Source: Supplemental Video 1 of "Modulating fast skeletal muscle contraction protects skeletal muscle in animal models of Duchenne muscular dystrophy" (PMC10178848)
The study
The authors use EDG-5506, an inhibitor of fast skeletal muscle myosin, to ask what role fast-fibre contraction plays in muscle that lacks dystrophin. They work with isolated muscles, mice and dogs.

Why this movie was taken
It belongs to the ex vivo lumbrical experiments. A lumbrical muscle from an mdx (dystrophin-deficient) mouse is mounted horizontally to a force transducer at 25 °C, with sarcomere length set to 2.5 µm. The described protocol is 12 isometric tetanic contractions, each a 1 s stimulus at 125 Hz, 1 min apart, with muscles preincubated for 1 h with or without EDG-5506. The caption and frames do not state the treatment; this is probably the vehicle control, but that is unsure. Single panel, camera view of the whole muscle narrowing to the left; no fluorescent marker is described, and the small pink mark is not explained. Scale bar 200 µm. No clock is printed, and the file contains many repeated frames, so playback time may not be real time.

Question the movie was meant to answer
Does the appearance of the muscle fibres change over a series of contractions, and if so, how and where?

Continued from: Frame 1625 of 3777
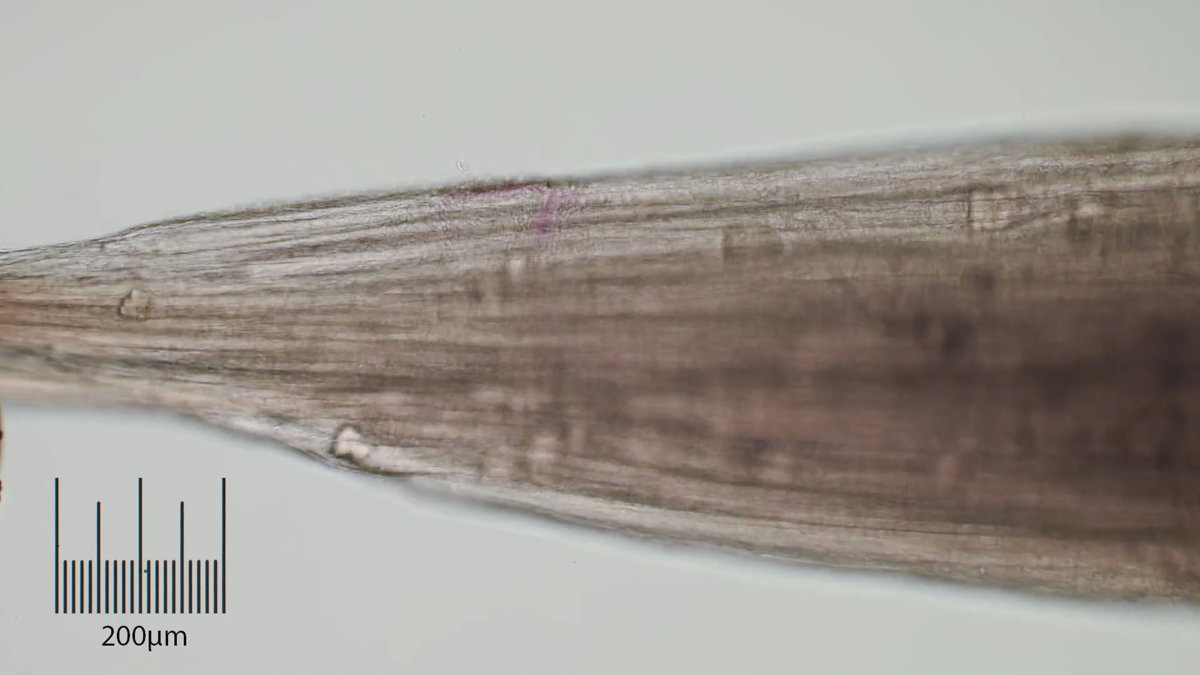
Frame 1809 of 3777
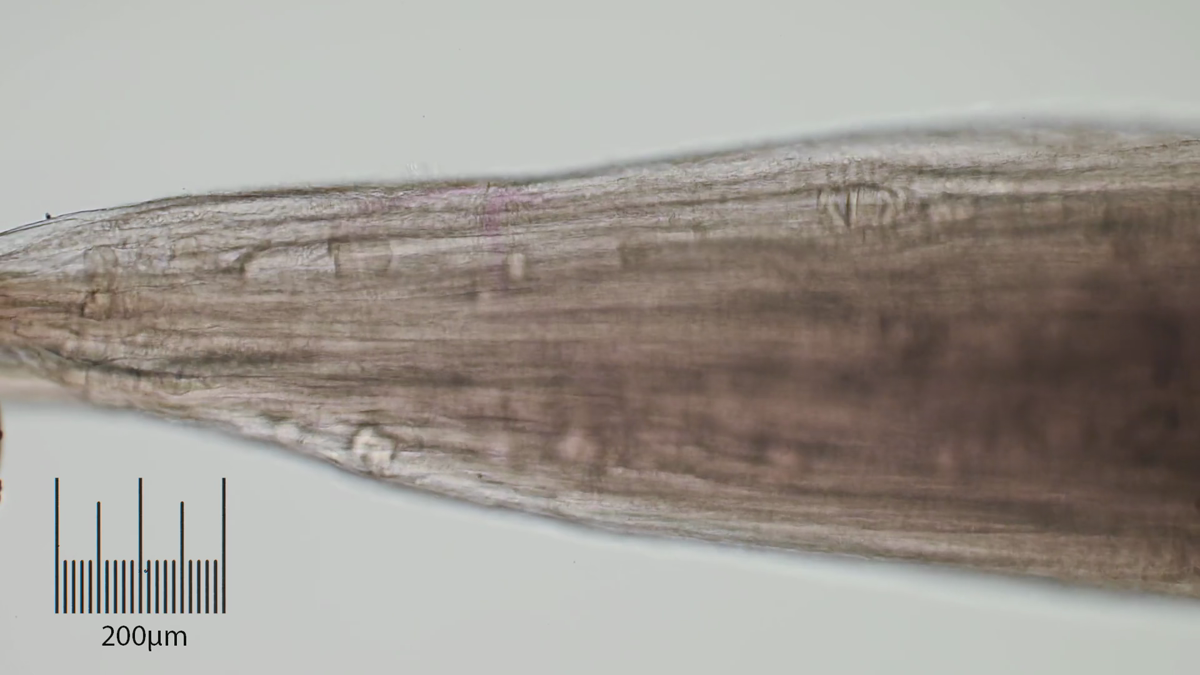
Broken fibre ends on the upper side now run toward the tendon while the muscle is otherwise at rest. The square edge midway along the taper travels about 430 µm between two contractions, in uneven spurts, passing beneath the surface mark. Crumpled, cross-folded fragments open up ahead of it, and one rounded fragment reaches the compact body beside the tendon. The pale square-ended segments now lying near the tendon therefore moved there along the upper fibres and are not just focus revealing what was already present.

Retraction this large, outside any stimulus, needs the fibre to have lost its hold in the belly. Calcium-driven contracture of the stump would supply the pull; elastic recoil released piece by piece as connections give way is the alternative, and fits the spurts.

Farther into the belly, another square edge moves about 170 µm the same way and becomes a bulging block with close transverse folds, as expected of hypercontracted fibre or buckled sarcolemma. Its last 40–50 µm comes with the tenth contraction, at the end. The surface mark drifts about 60 µm tendonward while deep pale spots stay put, so surface and deep fibres are mechanically uncoupled. The body near the tendon also moves about 40 µm tendonward, mostly with the contraction. Many deeper and lower fibres still look continuous.

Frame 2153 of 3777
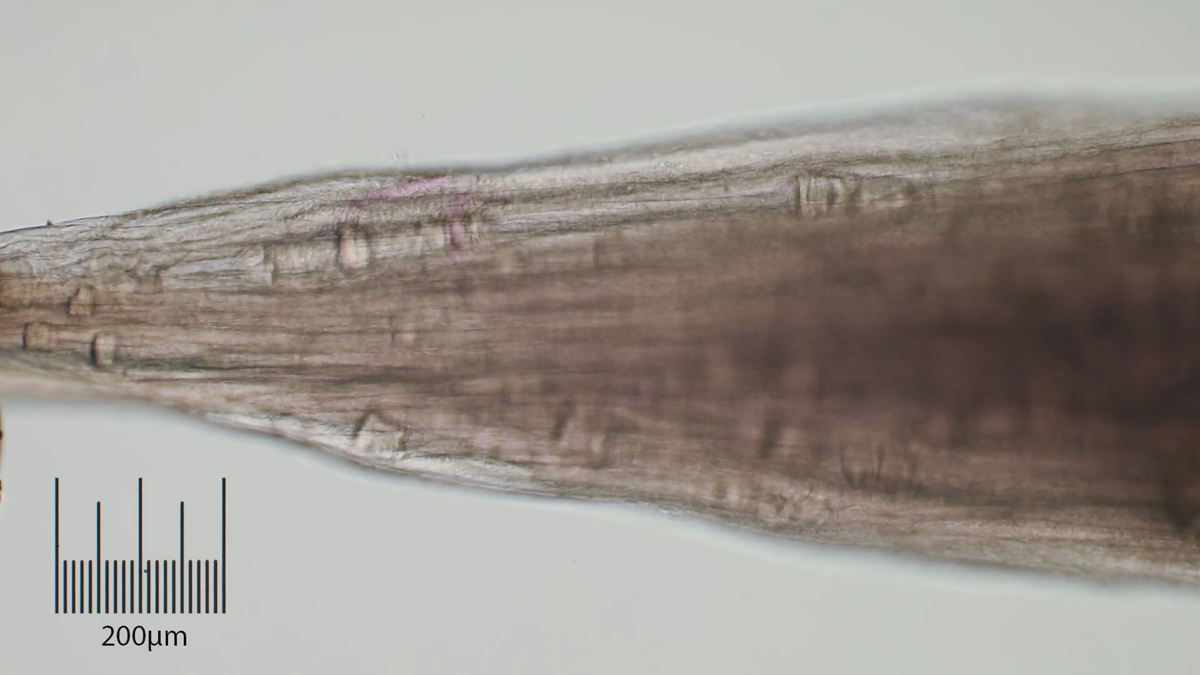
Fibre failure keeps running on the upper side and now reaches the lower side too. Soon after the tenth contraction, the folded block in the upper belly comes apart. A train of transverse folds leaves it and runs about 280 µm tendonward in some 50 frames of rest, and a pale box forms at its front. The rest of the block barely moves. The box then creeps another 150 µm or so, ever more slowly, and its gap to the square edge ahead halves, so material bunches on the tendon side as retracting fibres would. The eleventh contraction, midway, hardly interrupts this creep; calcium-driven contracture or viscoelastic recoil fits better than tetanic pulling.

Near the tendon, two compact bodies condense in place on the lower side shortly after the tenth contraction. Fibres therefore also clot close to their attachment, in addition to the fragment that slid in from above.

In the lower belly, a pale segment moves about 85 µm bellyward during rest, before the eleventh contraction. That contraction leaves cross-cutting edges that persist, and the lower border then grows lumpy over the next 100 frames. A passing focus change is unlikely. Deep darkening fluctuates, and deep fibres are too obscured to judge.

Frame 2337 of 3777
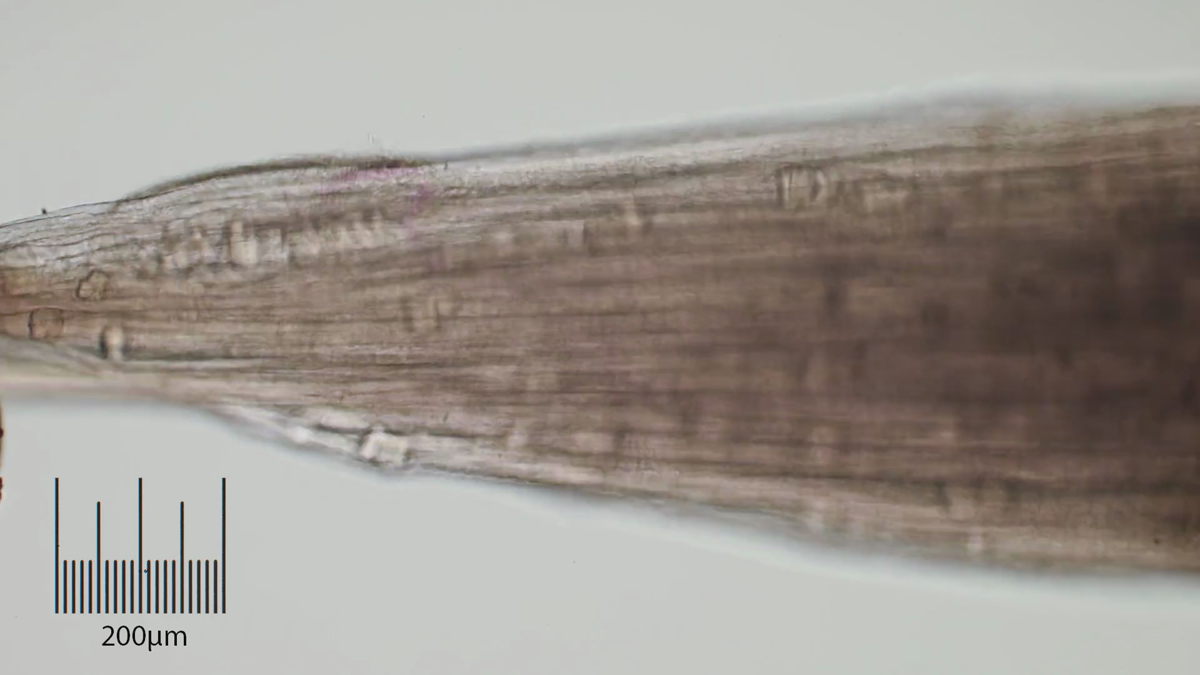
Fibres on the upper side are now crumpling against the tendon, which further supports loss of their anchorage in the belly. Triggered at the start by the twelfth contraction, the pale box travels about 125 µm tendonward, quickly at first and then ever more slowly, while the lower pale body stays put. Tissue between the box and the tendon bodies shortens by roughly 40%, folds into closely spaced transverse segments and bulges outward. The surface mark follows only about 60 µm before stopping, so even adjacent layers slide apart.

Almost all of this travel comes after the contraction is over, and its smooth slowing resembles viscoelastic recoil or calcium-driven contracture more than brief tetanic pulling. Hypercontracted stumps packed together are likely, but slack sleeves of sarcolemma and matrix buckling would look similar.

At the very end the muscle abruptly deforms as the next contraction begins. Many middle and lower fibres now appear continuous along the taper, so failure is still patchy. Several lower-belly edges fade as the border smooths, making my claim of failure there less secure.

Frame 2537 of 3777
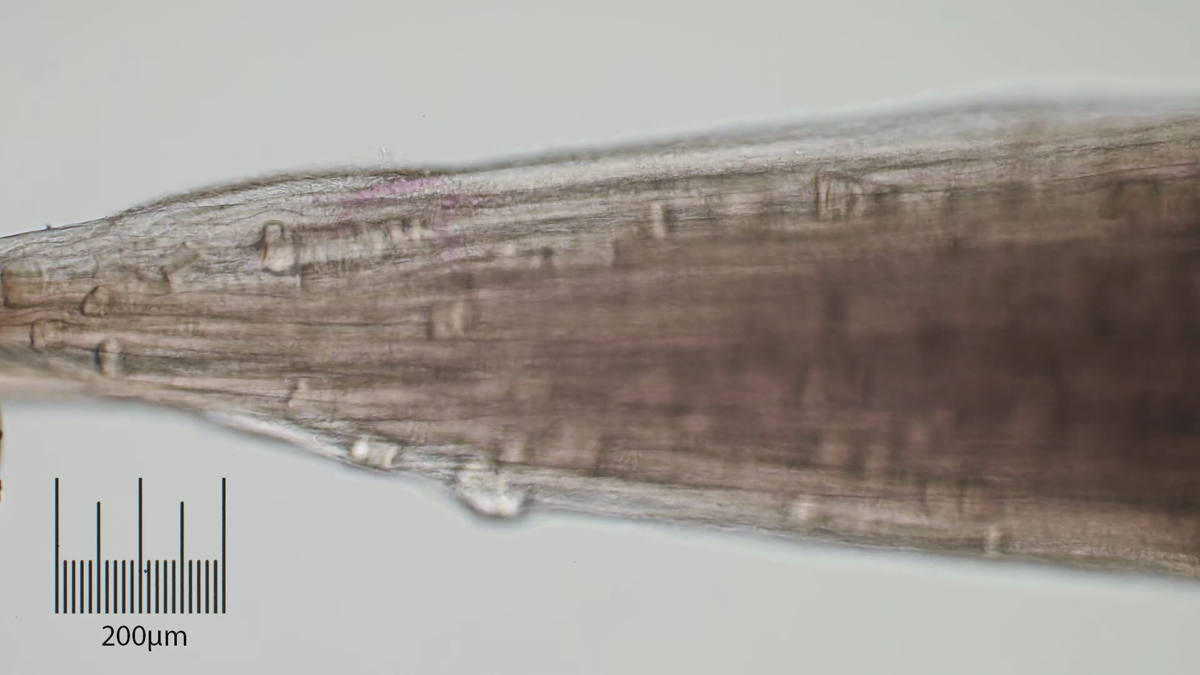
The muscle relaxes from the contraction caught in the last frame, and over the next 35 frames a pale, folded bulge swells on its lower border. The bulge grows from nothing to roughly 80 µm long while the pale body beside it stays put. Fibre material is therefore piling up or herniating there, rather than merely rolling into view; a hypercontracted stump or an emptied, ballooned sarcolemma would both fit.

On the upper side, the pale box slips about 25 µm back toward the belly as the muscle relaxes, rests nearly motionless, and shifts about 20 µm farther the same way with a new contraction at the end. The tendon bodies barely move lengthwise. Tissue between those bodies and the box therefore regains roughly 15% length, so part of its earlier crumpling was elastic, and some force still reaches this end from the belly.

The cross-cutting edges in the lower belly return and persist, so I was wrong to let their brief fading weaken the case for failure there. In the upper belly, a rounded dark patch, 30–40 µm across, becomes clearer and persists, a candidate clot, though focus contributes. Many fibres along the taper remain continuous.

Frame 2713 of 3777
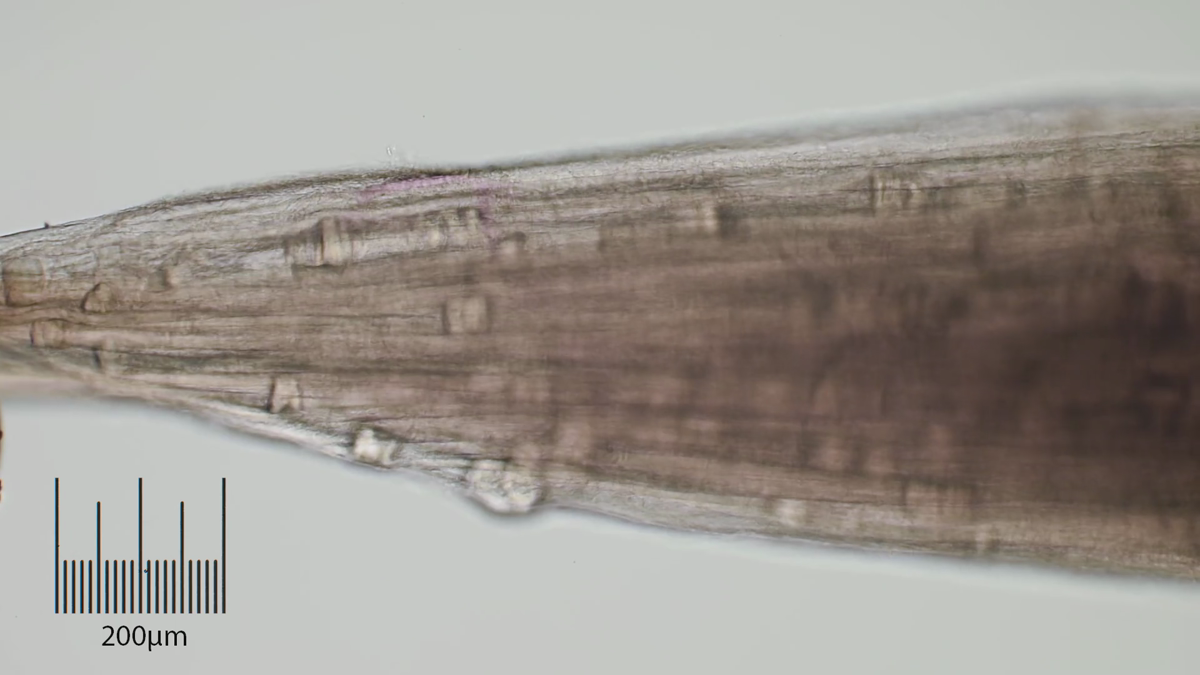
The upper fibres are now being drawn back toward the belly, reversing part of their earlier retraction. The pale box, the box midway along the taper and the folded block creep together, with faster steps midway and at the end, totalling about 50–65 µm. Their spacing barely changes. The tendon bodies and lower pale body stay put, while a central box moves only about 20 µm, so the upper layer is sliding over the core. Near the tendon, crumpled tissue lengthens by roughly 30% and its bulge flattens, so much of that shortening was reversible folding.

My inference that these fibres had lost all belly anchorage was too strong: surviving fibres or connective tissue must still pull on them. Contracture farther into the belly is a likely source; slackening of the tendon-side segments after contraction could also allow it. Angular dark patches sharpen there in the last step, possibly hypercontracted segments, though rolling and focus contribute. The bulge and pale body on the lower border persist, but no clear new break appears.

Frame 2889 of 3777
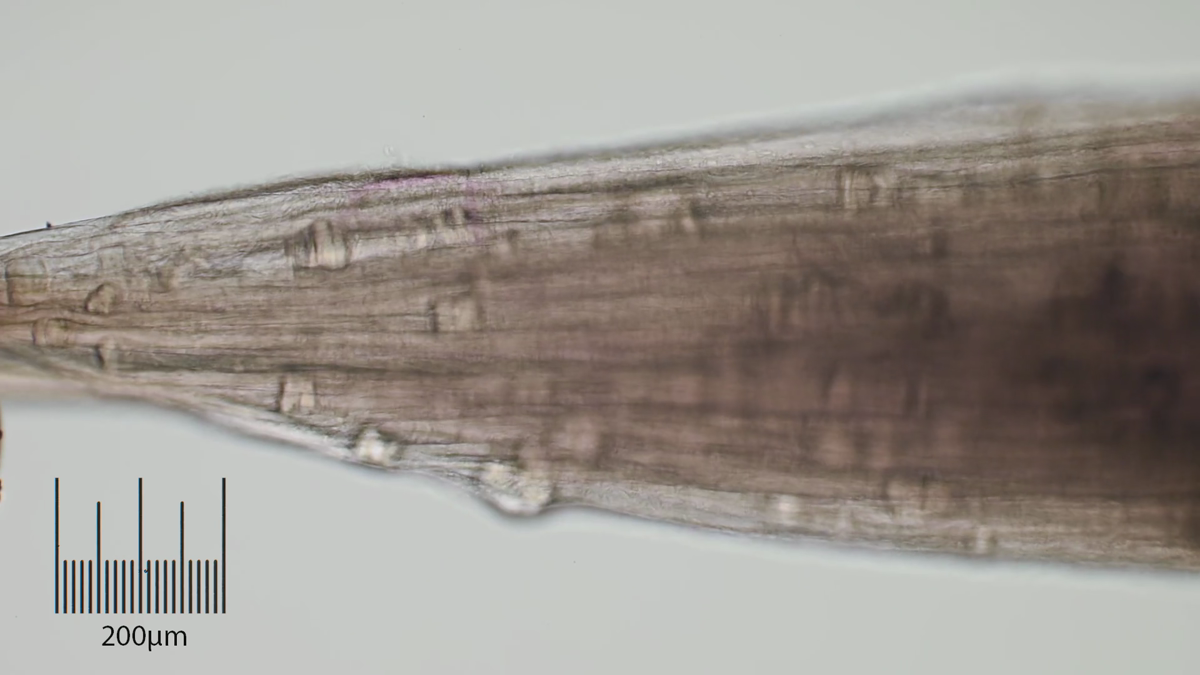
The upper fibres are sliding tendonward again, undoing more than half of the last pull toward the belly. This weakens my suggestion of sustained contracture farther into the belly, unless its hold has since slipped. The folded block creeps about 35 µm, with its largest step at the end; the box midway along the taper moves about 28 µm and the pale box only about 10 µm. A dark patch just inside the belly travels about 50 µm, so displacement grows with distance from the tendon. The upper tissue is therefore shortening along the taper, through residual cross-bridge tension, calcium-driven contracture or buckling of slack stumps.

In the last step the belly shifts sideways, and the lower bulge settles 10–15 µm toward the belly while upper fibres go the other way. That fits another contraction loading the two sides differently, although rolling contributes. Angular patches in the belly persist, as candidate hypercontracted segments, but no clear new break appears and many fibres remain continuous.

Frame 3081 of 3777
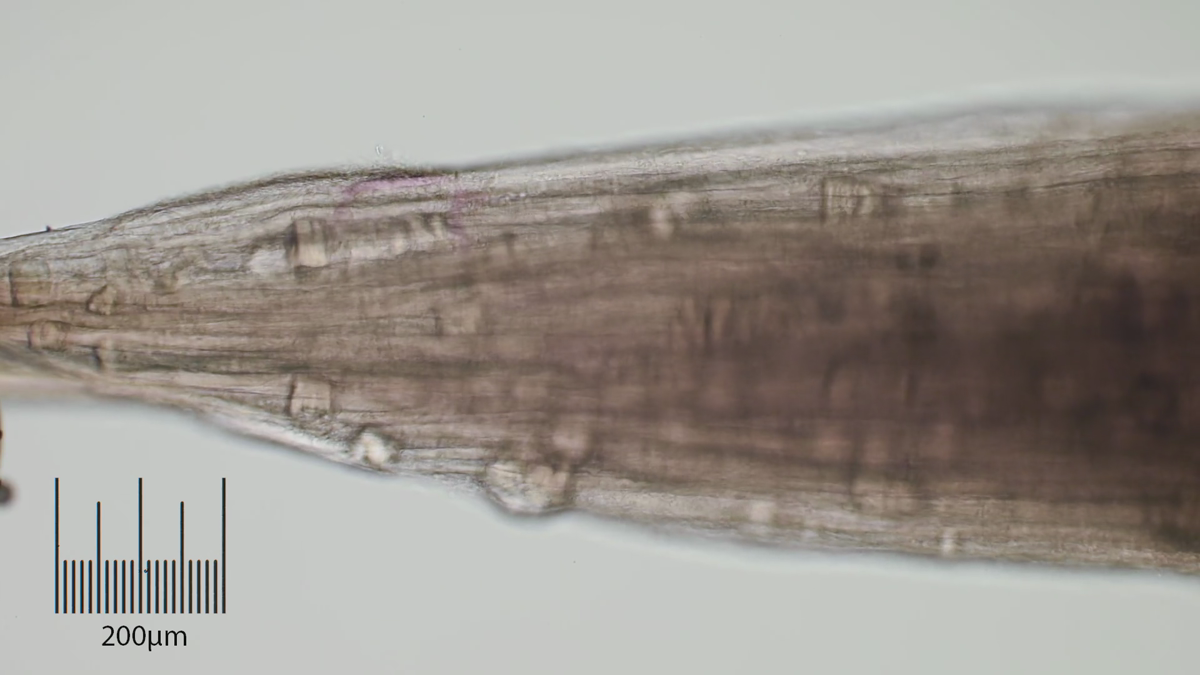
The lower surface fibres are now shortening from both ends toward the folded bulge, suggesting that it grows by packing in slack or overcontracted fibre rather than merely rolling into view. Pale segments in the lower belly step tendonward, creep, then step again, totalling about 30–40 µm. The pale body on the tendon side edges about 15–20 µm the opposite way. Tissue between them loses roughly 8% of its length and the bulge widens by about a third. The creep could reflect calcium-driven contracture or passive recoil.

The upper fibres nearly rest until the last step, when the folded block, midway box and surface mark shift about 20–30 µm tendonward together, probably with another contraction, although the upper belly also rolls inward.

In that step, angular patches in the belly appear to jump about 70 µm tendonward while the rounded dark patch stays put lengthwise. A tear between them, or slippage between layers, would fit; different patches coming into focus is possible. Many middle fibres remain continuous.

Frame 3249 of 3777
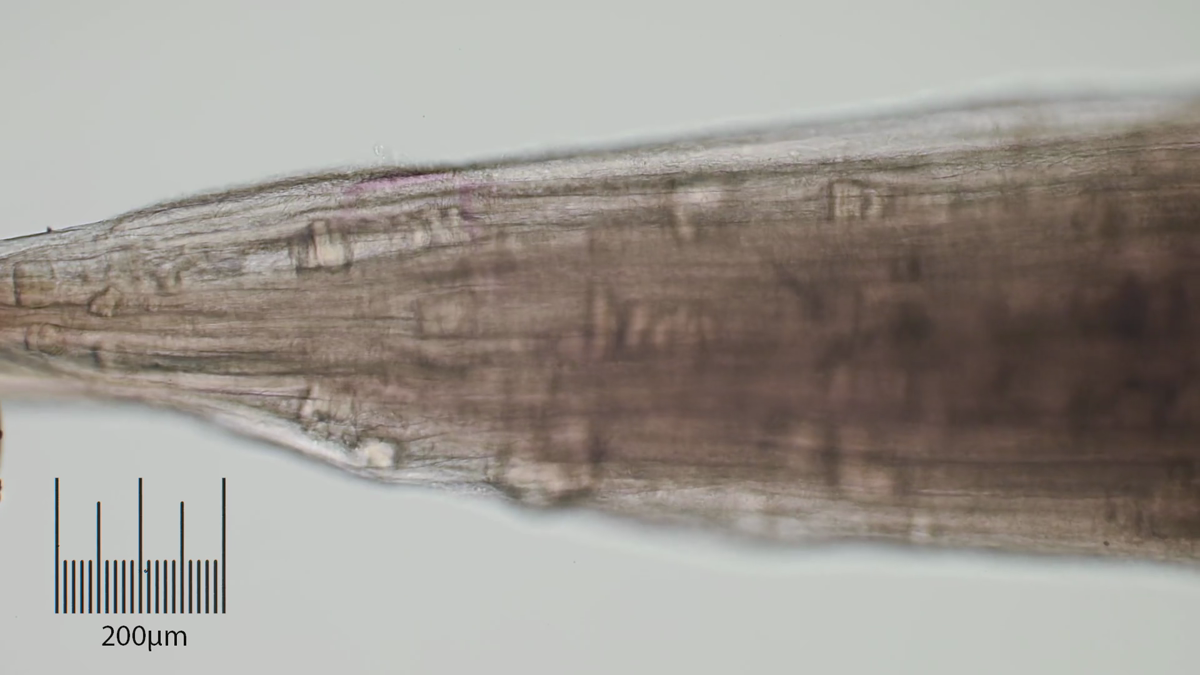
The deep, core-side fibres are now retracting toward the tendon, so loss of mechanical continuity is no longer seen only near the surfaces. The angular segments in the mid-belly travel about 100 µm tendonward, fast at first and then ever more slowly, with a small final step. The rounded dark patch farther into the belly stays put, so a tear or slip between them now looks much more likely than different patches coming into focus. Slowing of this kind fits recoil after a break or calcium-driven contracture.

The segments trail out into a longer row of close transverse folds, probably hypercontracted sarcomeres or buckled sarcolemma piling up. Upper fibres slide about 10–25 µm the opposite way, toward the belly, so the layers remain uncoupled.

Late on, the lower border draws inward and the folded bulge flattens, perhaps with another contraction. Its size therefore depends partly on rolling, and its earlier widening is weaker evidence for growth. Many neighbouring fibres remain continuous.

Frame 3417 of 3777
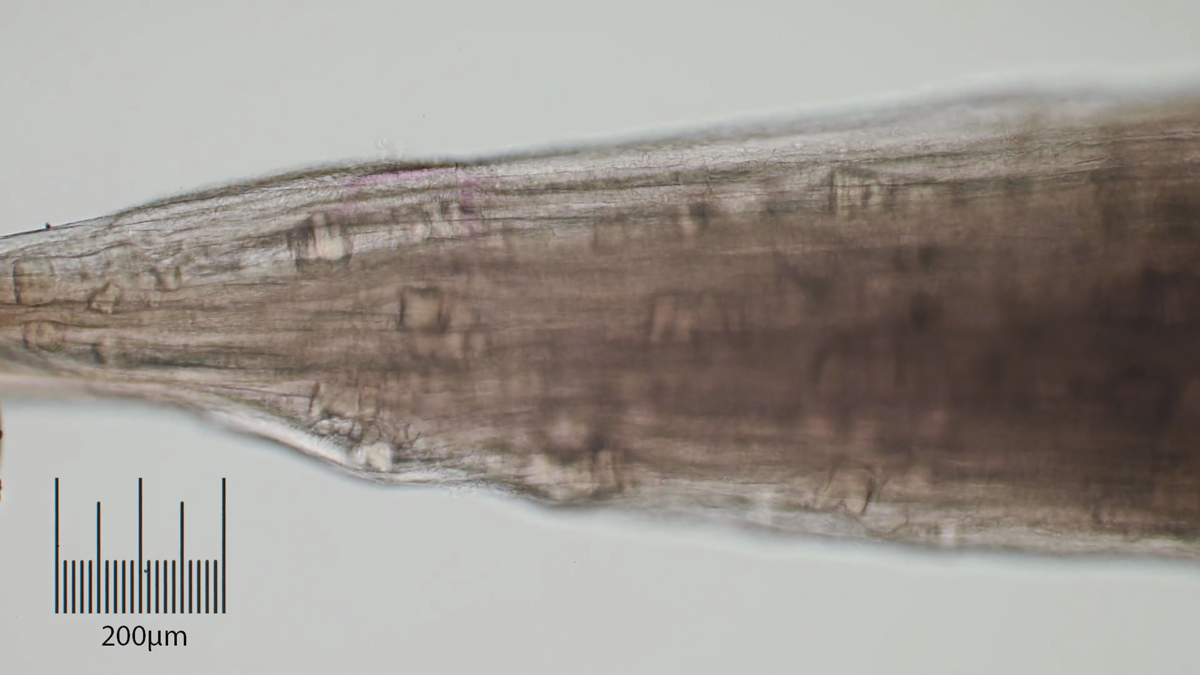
Deep fibres now appear to be separating at a visible break, as expected if overcontracted segments pull weak or torn tissue apart. As the muscle relaxes from the last contraction, the front of the mid-belly row of angular segments retracts roughly 110 µm tendonward, mostly early, then slows behind the central box. The trailing segments move about 35 µm toward the belly and then hold still. I treated that row as one pile-up, but its parts moving apart suggest either two stumps or neighbouring fibres slipping. No recoil closes the gap.

On the lower side, a square-ended, folded segment steps bellyward, creeps, then jumps about 110 µm, totalling some 200 µm, while the pale body on the tendon side barely moves. The jump falls well between stimuli, so no contraction drives it. A belly-side stump whose last connections give way under its own contracture or elastic tension would move like this, although a different patch coming into focus could mimic it. In the same moment the flattened lower bulge becomes prominent again, which suggests that tension across it was released and that its flattening was partly reversible. Upper-layer blocks nearly rest, and many neighbouring fibres remain continuous.

